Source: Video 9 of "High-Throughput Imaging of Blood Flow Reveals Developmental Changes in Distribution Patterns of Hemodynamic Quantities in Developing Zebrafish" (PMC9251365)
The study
The authors film fluorescent red blood cells in anaesthetised, agarose-mounted zebrafish at 2 to 6 days post-fertilization, and estimate flow speed, vessel diameter, hematocrit (the red-cell fraction of blood) and wall shear stress in trunk vessels.

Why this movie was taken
It belongs to a validation set of seven 2-day-old Tg(gata1:dsRed);Tg(kdrl:EGFP) fish, injected with control or Gata1 morpholino to obtain a range of hematocrits. This fish received Gata1 morpholino (1 nl, 0.1 mM). Red (dsRed) marks red blood cells; green (EGFP) marks endothelial cells lining vessels. Single merged view of the mid-trunk to tail at 80x; the paper's convention is head left, tail right, dorsal up. Recorded at 100 fps for 2000 frames and played at 100 fps; the supplied file has 600 frames. A small clock is printed at upper left. No scale bar is visible.

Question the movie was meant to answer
How many red blood cells circulate in this fish, and how do they move through the trunk and tail vessels?

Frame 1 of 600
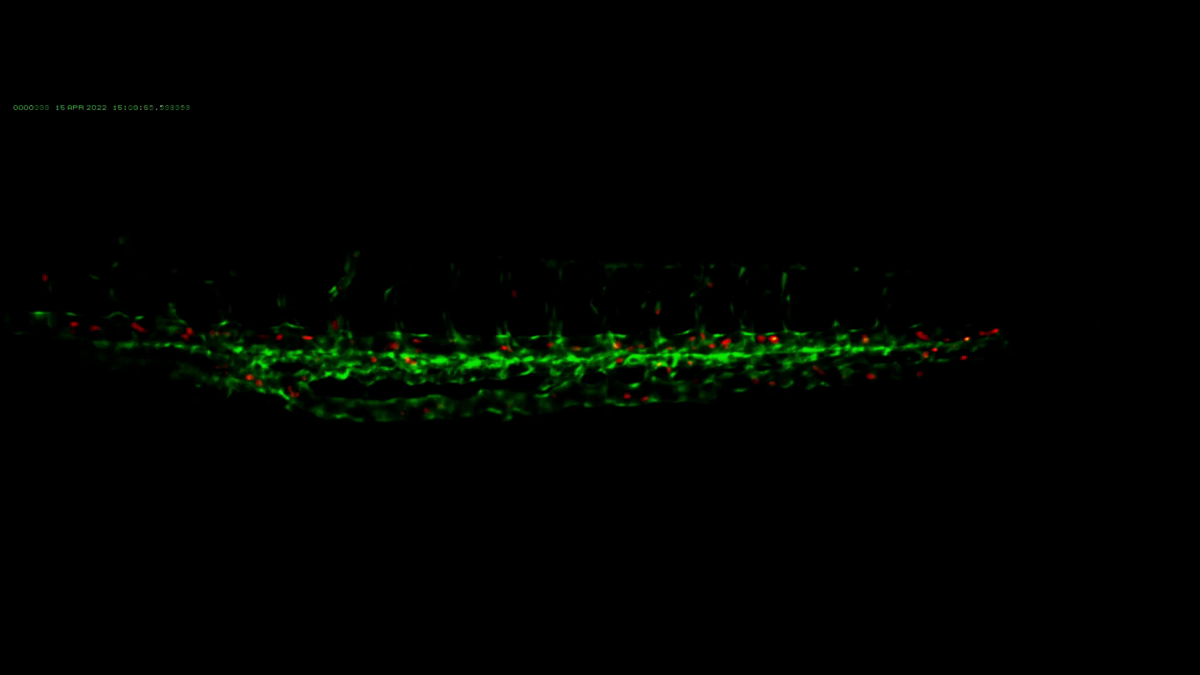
This two-day-old zebrafish runs a simple circuit in its trunk and tail. The heart drives blood tailward through the dorsal aorta. At the end of the circuit the blood turns into the caudal vein and its plexus and drains headward, while intersegmental vessels carry side loops up between the somites. Gata1 is the transcription factor that commits precursors to the red-cell lineage, so partial knockdown should thin the blood without stopping the heart. Embryos this young tolerate that because oxygen diffuses in through the skin. The experiment asks how many cells still circulate and how they travel.

The knockdown looks incomplete: dsRed marks several dozen red cells, mostly separated by cell-free gaps, rather than a packed column. They are strung along the aorta, scattered through the venous plexus and present at the tail turn, so both limbs of the circuit contain cells. Only a few lie in the intersegmental vessels. kdrl:EGFP outlines a built vascular bed, with a meshed plexus below the aorta and fainter, broken-looking intersegmental vessels that probably lie partly out of focus. Elongated dsRed shapes could be flattened cells, neighbours in file or motion blur; one frame cannot show flow. Because the reporter uses the gata1 promoter, knockdown might also dim some cells and lower the count.

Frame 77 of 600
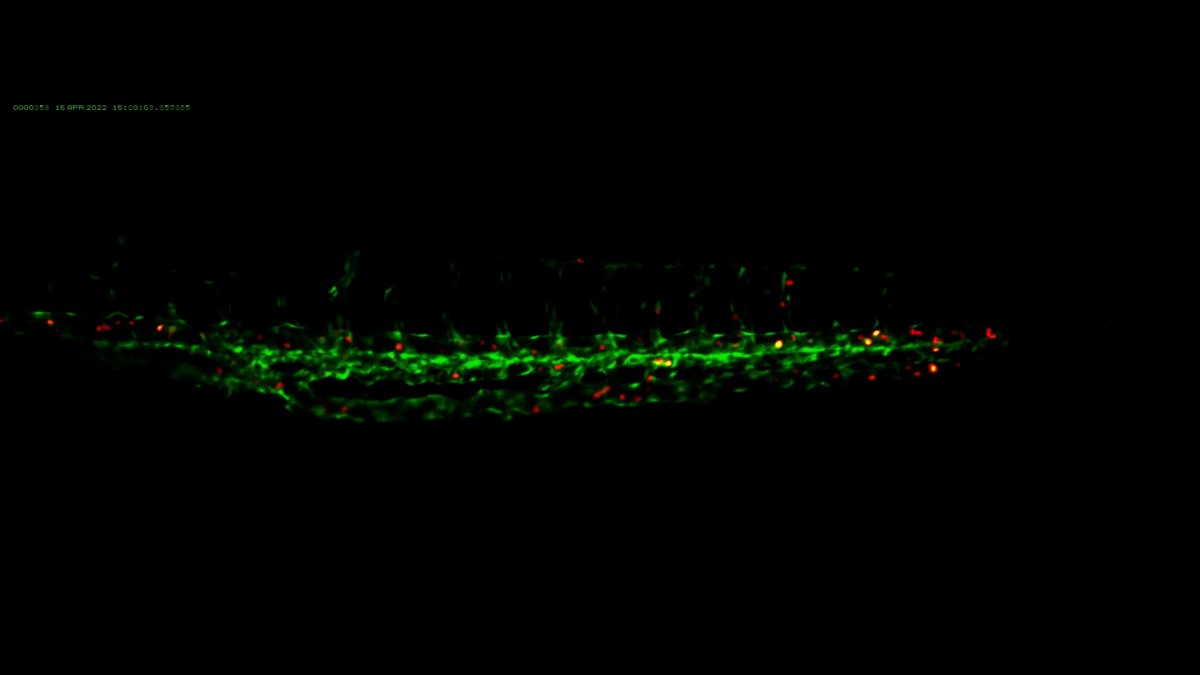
Blood is circulating through the whole tail circuit: over roughly 2.5 s, about six heartbeats move the dsRed-marked red cells tailward along the aorta, round the tail turn and headward through the ventral plexus, while the EGFP-marked endothelium stays put. Each beat lasts close to 0.4 s. Aortic cells surge, then slow almost to a stop before the next surge, so the heart is moving this thinned blood in pulses. Cells occupy both limbs throughout and their number stays at several dozen, so supply and return look roughly balanced on average, and the regrouping at the tail turn shows no net pile-up.

Cells now lie high in a posterior intersegmental vessel and one in the dorsal longitudinal vessel above the somites. At least some side loops must be open, so the broken EGFP outlines more likely reflect focus than missing vessel. One dsRed cell stays at the same place in a mid-tail intersegmental vessel throughout, rocking slightly in time with the heartbeat, so it is probably lodged or held where there is no net flow.

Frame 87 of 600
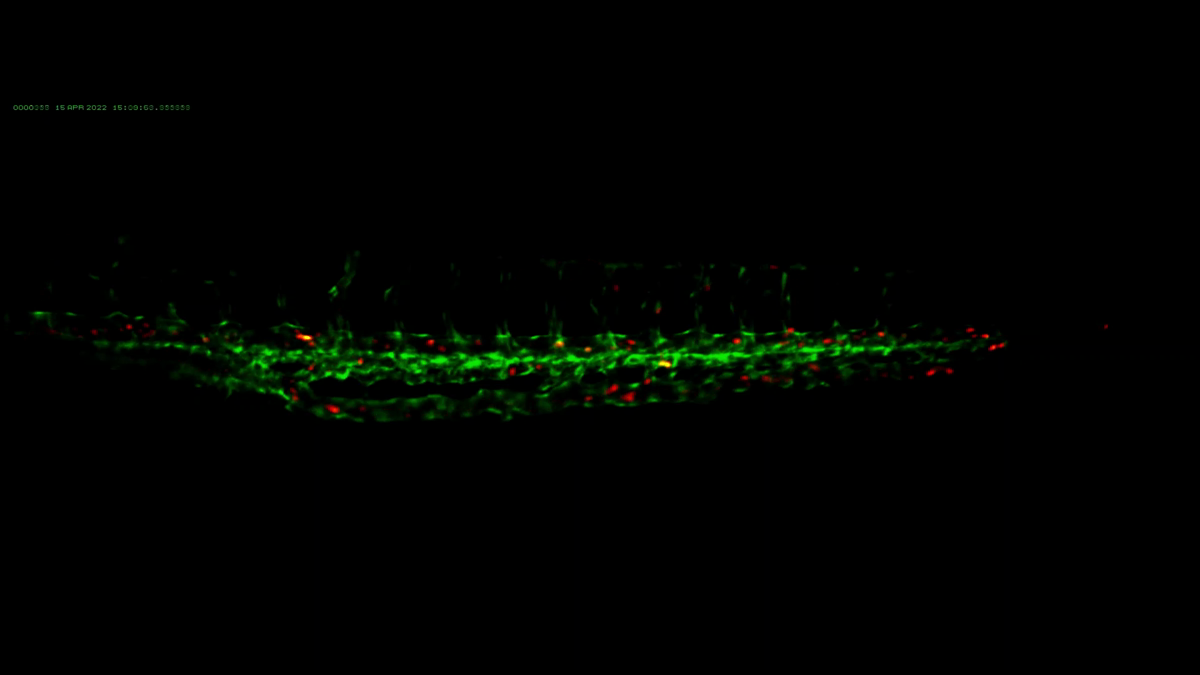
A single beat shows how the pulse passes through the circuit as red cells run tailward in the aorta, round the tail turn, and return headward through the ventral plexus. A posterior aortic cluster creeps early in this roughly 0.3 s interval, then surges toward the tail turn. A more anterior aortic cell nearly stalls and then jumps ahead at about the same time, which fits diastole followed by systole. A bright venous cell drifts headward meanwhile and is still slowing for the first 0.05 s or so of the aortic surge. The pulse therefore reaches the vein slightly late and damped, probably after vessel-wall stretch and the plexus's many branches.

The cell in the posterior intersegmental vessel descends slowly, so that vessel is likely a vein draining the dorsal longitudinal vessel. One dsRed spot between the main vessels stays put while neighbours stream past; it is probably an adherent or trapped cell. The mid-tail intersegmental cell also persists, supporting lodging there.

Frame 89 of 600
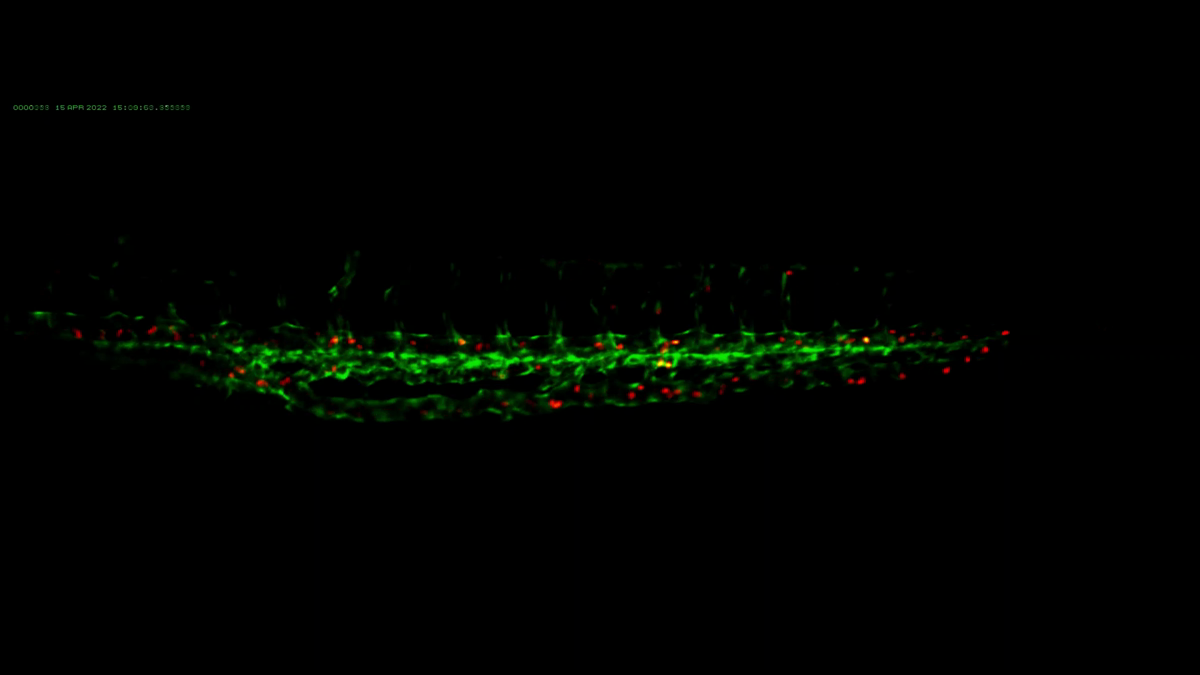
The venous side now carries the stronger push. Red cells in the ventral plexus run headward by roughly one and a half somite lengths, while most aortic cells move tailward by only about 0.6 to 0.9. Just before, the vein was still slow as the aorta surged, so this reversal supports a systolic wave that reaches the vein late, as the aorta relaxes toward diastole. Cells in both vessels advance less in the second half of the interval, because both are now past their peak; the vein simply keeps more of its speed. At the tail turn, cells round the bend in single file, with no hold-up.

Side loops are draining downward. One cell leaves the dorsal longitudinal vessel for the top of the posterior intersegmental vessel, and a faint cell descends in a mid-tail one, so both are probably veins. Two other intersegmental cells stay put. The immobile bright spot between the main vessels now resolves into two lobes, probably two adherent cells; these are not circulating.

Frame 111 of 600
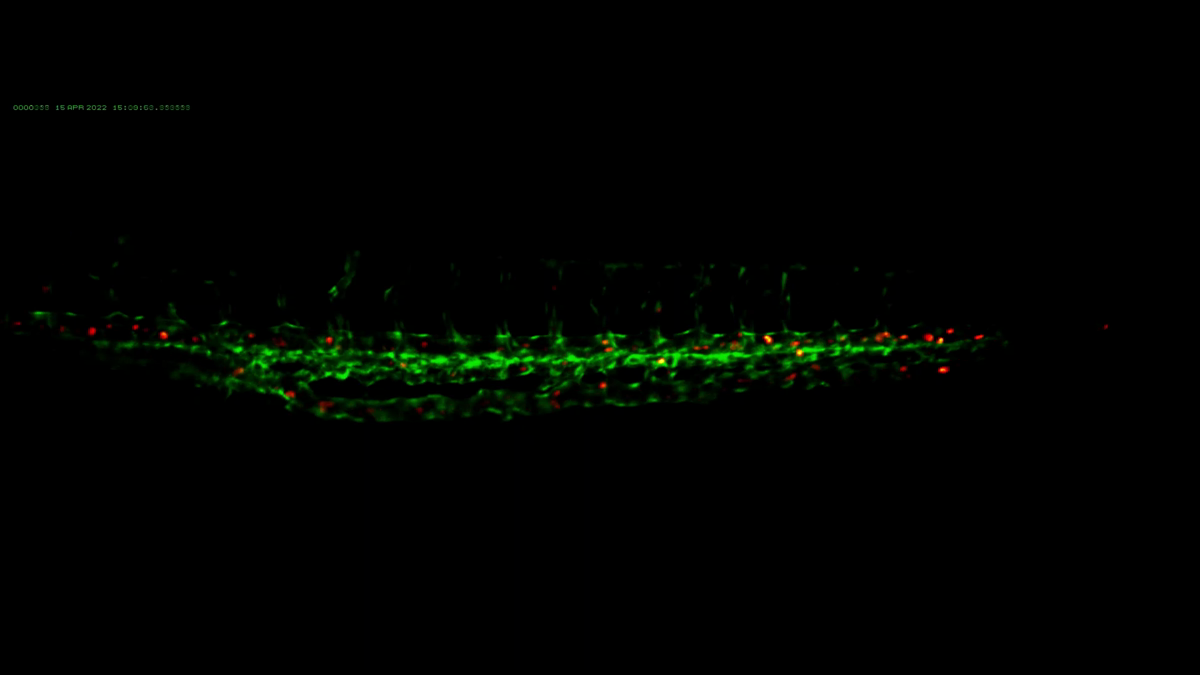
The heart delivers this sparse blood in batches, so the red cells redistribute around the circuit. The posterior ventral plexus held about eight red cells at the start of this roughly 0.7 s interval and drops to two or three near its end; farther forward the count first rises, then falls by about a third as cells run on headward. Meanwhile a loose group has moved down the posterior aorta toward the tail turn, nearly doubling the count there. Local hematocrit therefore swings widely, probably because chance spacing matters when cells are few, and supply and return match only on average.

Two beats fall in the interval. With the second, a posterior aortic pair apparently surges tailward, then slows, while a bright cell rounds the bend into the vein quickly. That supports the delayed venous push, although cell matching is tentative.

The posterior intersegmental cell descends until it is lost from view, and another descends an anterior intersegmental vessel, so both are probably veins. One lobe of the stationary pair disappears after holding briefly; that cell may have detached, while its neighbour remains lodged.

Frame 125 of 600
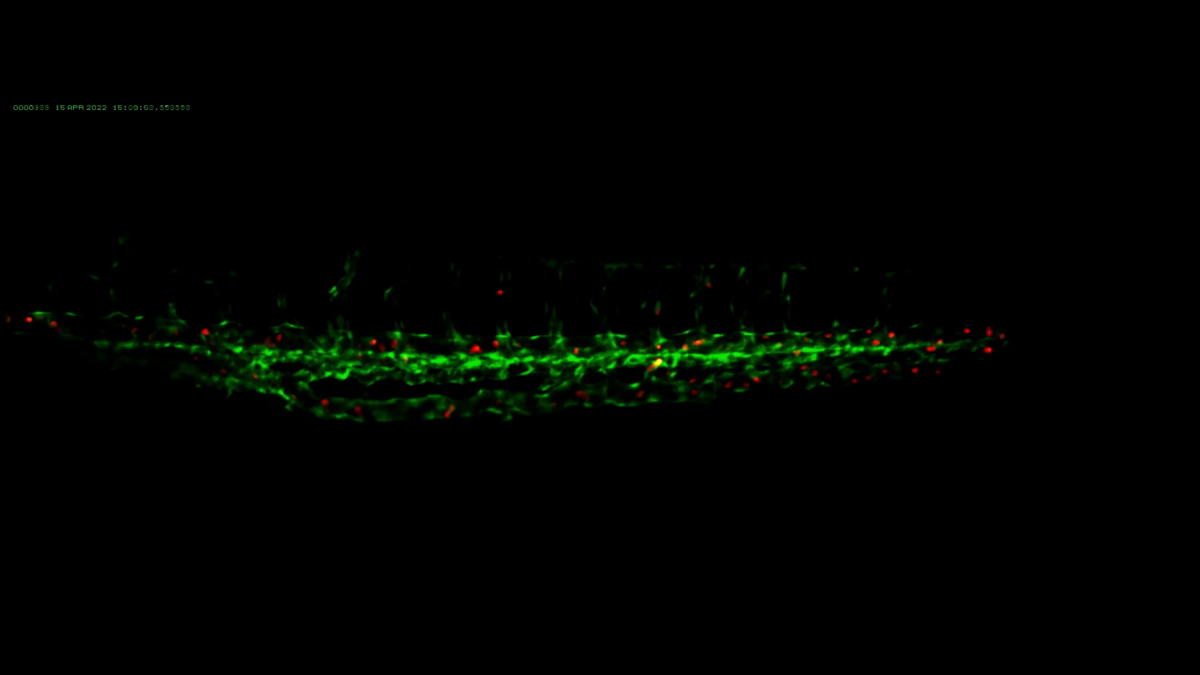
The sparse blood now refills the vein: the aortic group last seen nearing the tail turn feeds round it, and by the end of this roughly 0.5 s interval the posterior plexus holds a loose file of well-separated red cells where there were only a few. This supports batchwise circulation, with local hematocrit reflecting how cells happen to be grouped. Cells near the tail turn creep, then advance headward faster, consistent with the pulse, although cell matching is tentative.

One side loop can now be followed almost end to end. A red cell climbs a mid-tail intersegmental vessel, an artery, and lingers for about 0.25 s at the dorsal longitudinal vessel. It then shifts headward by about one segment and starts down the neighbouring vessel, a vein. The pause coincides with the slow phase of the aorta and ends with the next beat, so it is mostly diastole reaching the side loop; a weak pressure difference where branches meet could add to it.

The lodged cell between the main vessels and the mid-tail intersegmental cell remain, so neither counts as circulating.

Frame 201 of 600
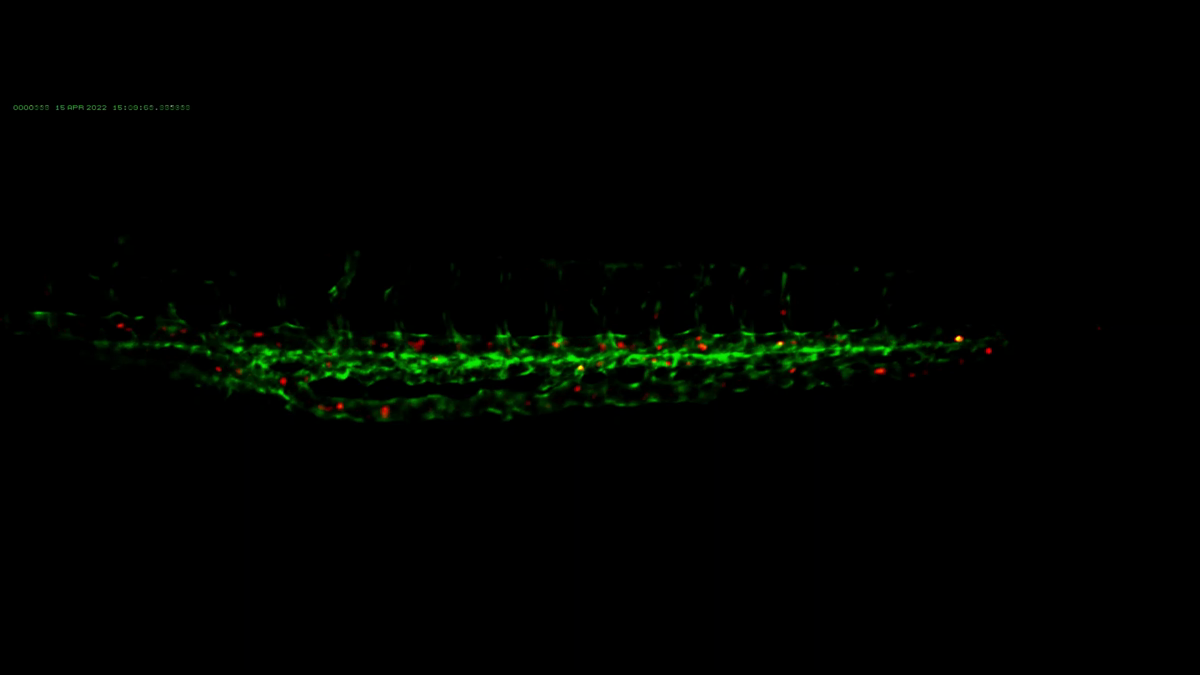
The heart keeps circulating this thinned blood in uneven batches for another roughly 2.5 s, with six to seven beats at a steady spacing near 0.4 s. The well-stocked posterior plexus empties headward, while red cells become more numerous farther forward in the ventral plexus. Small groups then reappear in the posterior aorta, and a sparse file briefly refills the posterior vein before the tail turn thins to a few cells. Endothelial outlines do not shift and the beat does not falter, so the spacing of the cells, rather than vessel remodelling or a failing pump, probably sets these swings.

Intersegmental and dorsal longitudinal vessels carry only occasional single cells. Late on, one climbs the vessel just headward of the posterior intersegmental vein, crosses dorsally and descends that vein, where it lies low at the end. Plasma probably perfuses these loops even when no cell marks the flow.

The mid-tail intersegmental cell persists, still rocking with the beat. The lodged cell between the main vessels looks less certain: late on, its bright signal fades there while a similar cell appears slightly farther headward. It may have released, though a dim spot remains and another passing cell could explain this.

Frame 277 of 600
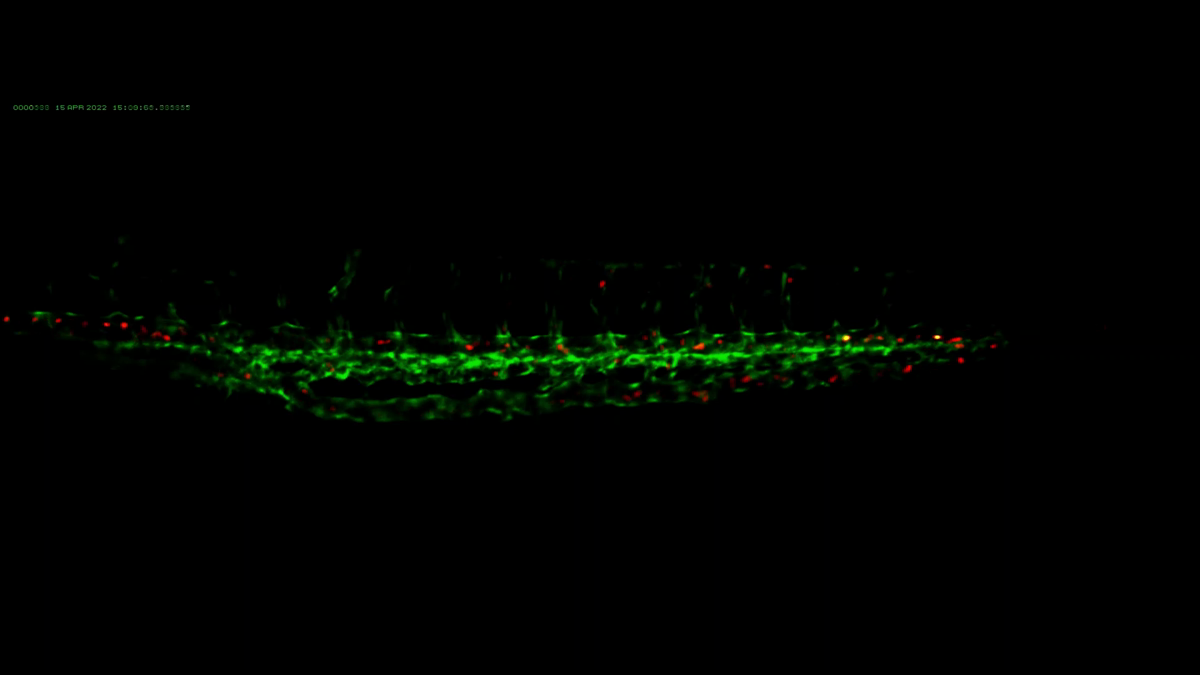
The cell lodged in the mid-tail intersegmental vessel comes free. After rocking in place with every beat since the recording began, it slides down at about 7.2 s and takes roughly half a second to reach the dorsal wall of the aorta, where it is lost among passing cells. It leaves against the direction expected if this vessel is an artery, so its upstream path was probably too tight or its driving pressure too weak to carry it on.

Around it the circuit keeps cycling. Over this roughly 2.5 s interval the posterior aorta gains and loses single-file groups of red cells more than once, ending better stocked than it began, with spaced cells reaching the tail turn. The forward ventral plexus fills and then thins again to a loose scatter. This is the same uneven delivery seen earlier rather than an unusually large batch, and not evidence of new cells being made, which would be too slow.

One side loop is traced in full: a cell climbs an intersegmental artery, moves headward about two segments in the dorsal longitudinal vessel and starts down a mid-tail vein. Two others end near the top of the posterior intersegmental vein.

No bright cell remains at the former lodging site between the main vessels, which favours release.

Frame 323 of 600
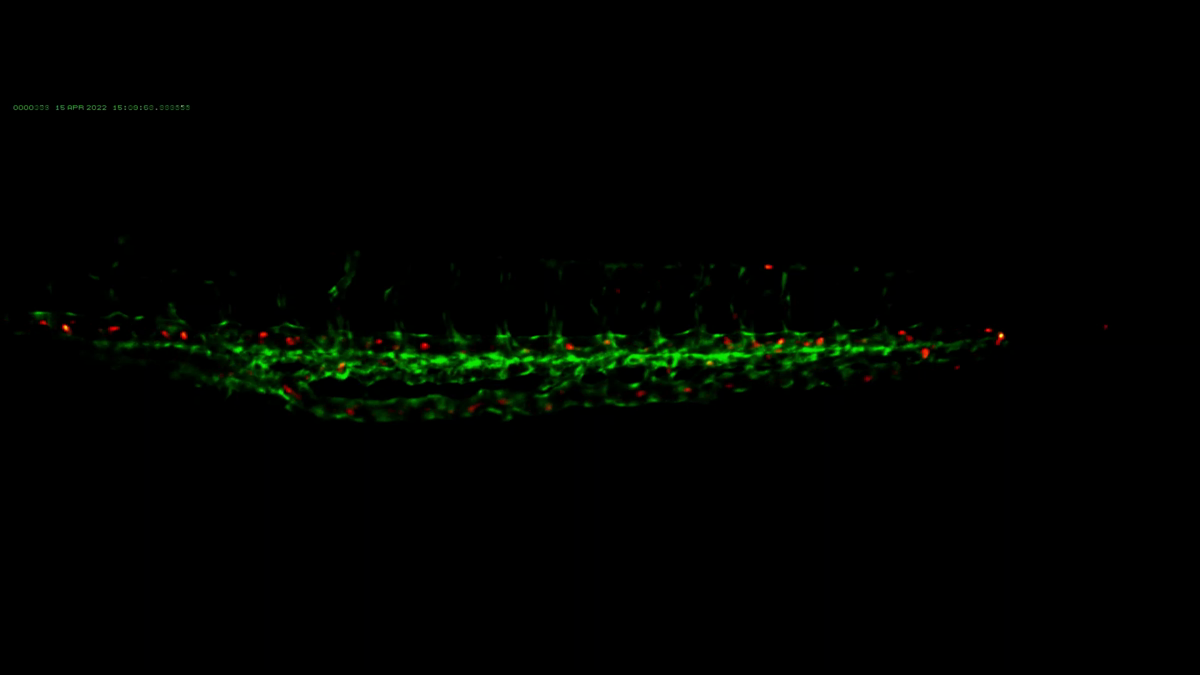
The group that had filled the aorta now passes into the venous return, as expected if neighbouring red cells stay loosely together around the tail turn. Over this roughly 1.5 s interval, cells gather at the turn, appear as small clusters in the posterior vein and thin out there, then gather and thin again. Meanwhile the forward ventral plexus, thinly stocked at the start, regains a loose file. More spaced cells follow in the aorta, and a new group reaches the turn at the end. The bend therefore clears its load, with no sign of blockage.

The mid-tail intersegmental cell that came from the dorsal longitudinal vessel descends and is lost near the main vessels, supporting venous drainage. In the next vessel tailward, where the lodged cell had been, a new cell climbs from the aorta, stops at almost the same spot for about 0.4 s, then continues upward. That vessel is therefore a perfused artery with a place where cells catch, probably a narrowing.

Later, a cell climbs a more posterior intersegmental vessel and reaches the adjoining dorsal longitudinal vessel, marking another artery.

A bright cell ends between the posterior aorta and vein, ahead of the turn. It may be taking a short connecting channel, or merely overlap at another depth.

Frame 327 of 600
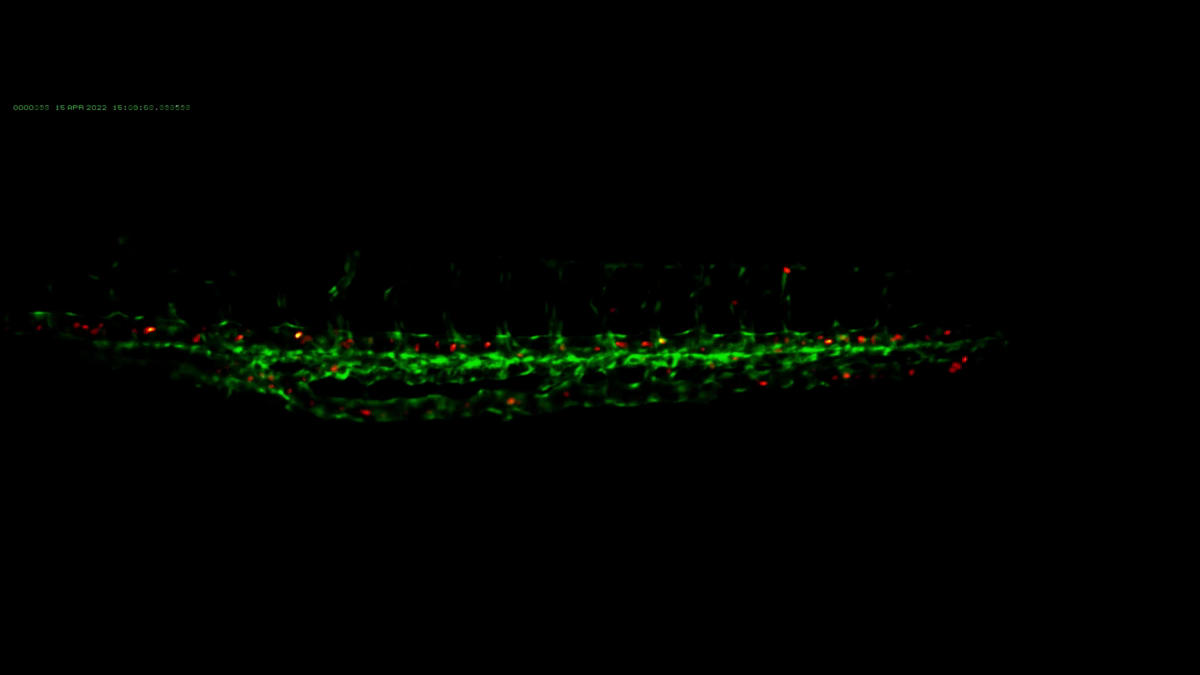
The posterior circuit appears to have a shortcut. A red cell runs along the aorta, turns ventrally before the tail tip, crosses to the plexus and heads headward. The bright cell first seen between the two vessels also joins the vein, which favours a connecting channel over the overlap I considered earlier. A neighbouring aortic cell carries on toward the tip, while others round the terminal bend, so flow probably divides between the two routes.

Over this roughly 0.13 s, the aorta slows more than the vein. The onward cell's steps shrink to about a quarter and those of upstream cells to roughly half, while venous cells keep about two-thirds of their pace. Uneven sampling would affect both vessels alike, so this supports a delayed, damped venous pulse.

The dorsal longitudinal cell moves tailward to the top of the posterior intersegmental vein, while a faint cell probably climbs the vessel just headward. Local flow there apparently runs from artery to nearest vein, not always headward.

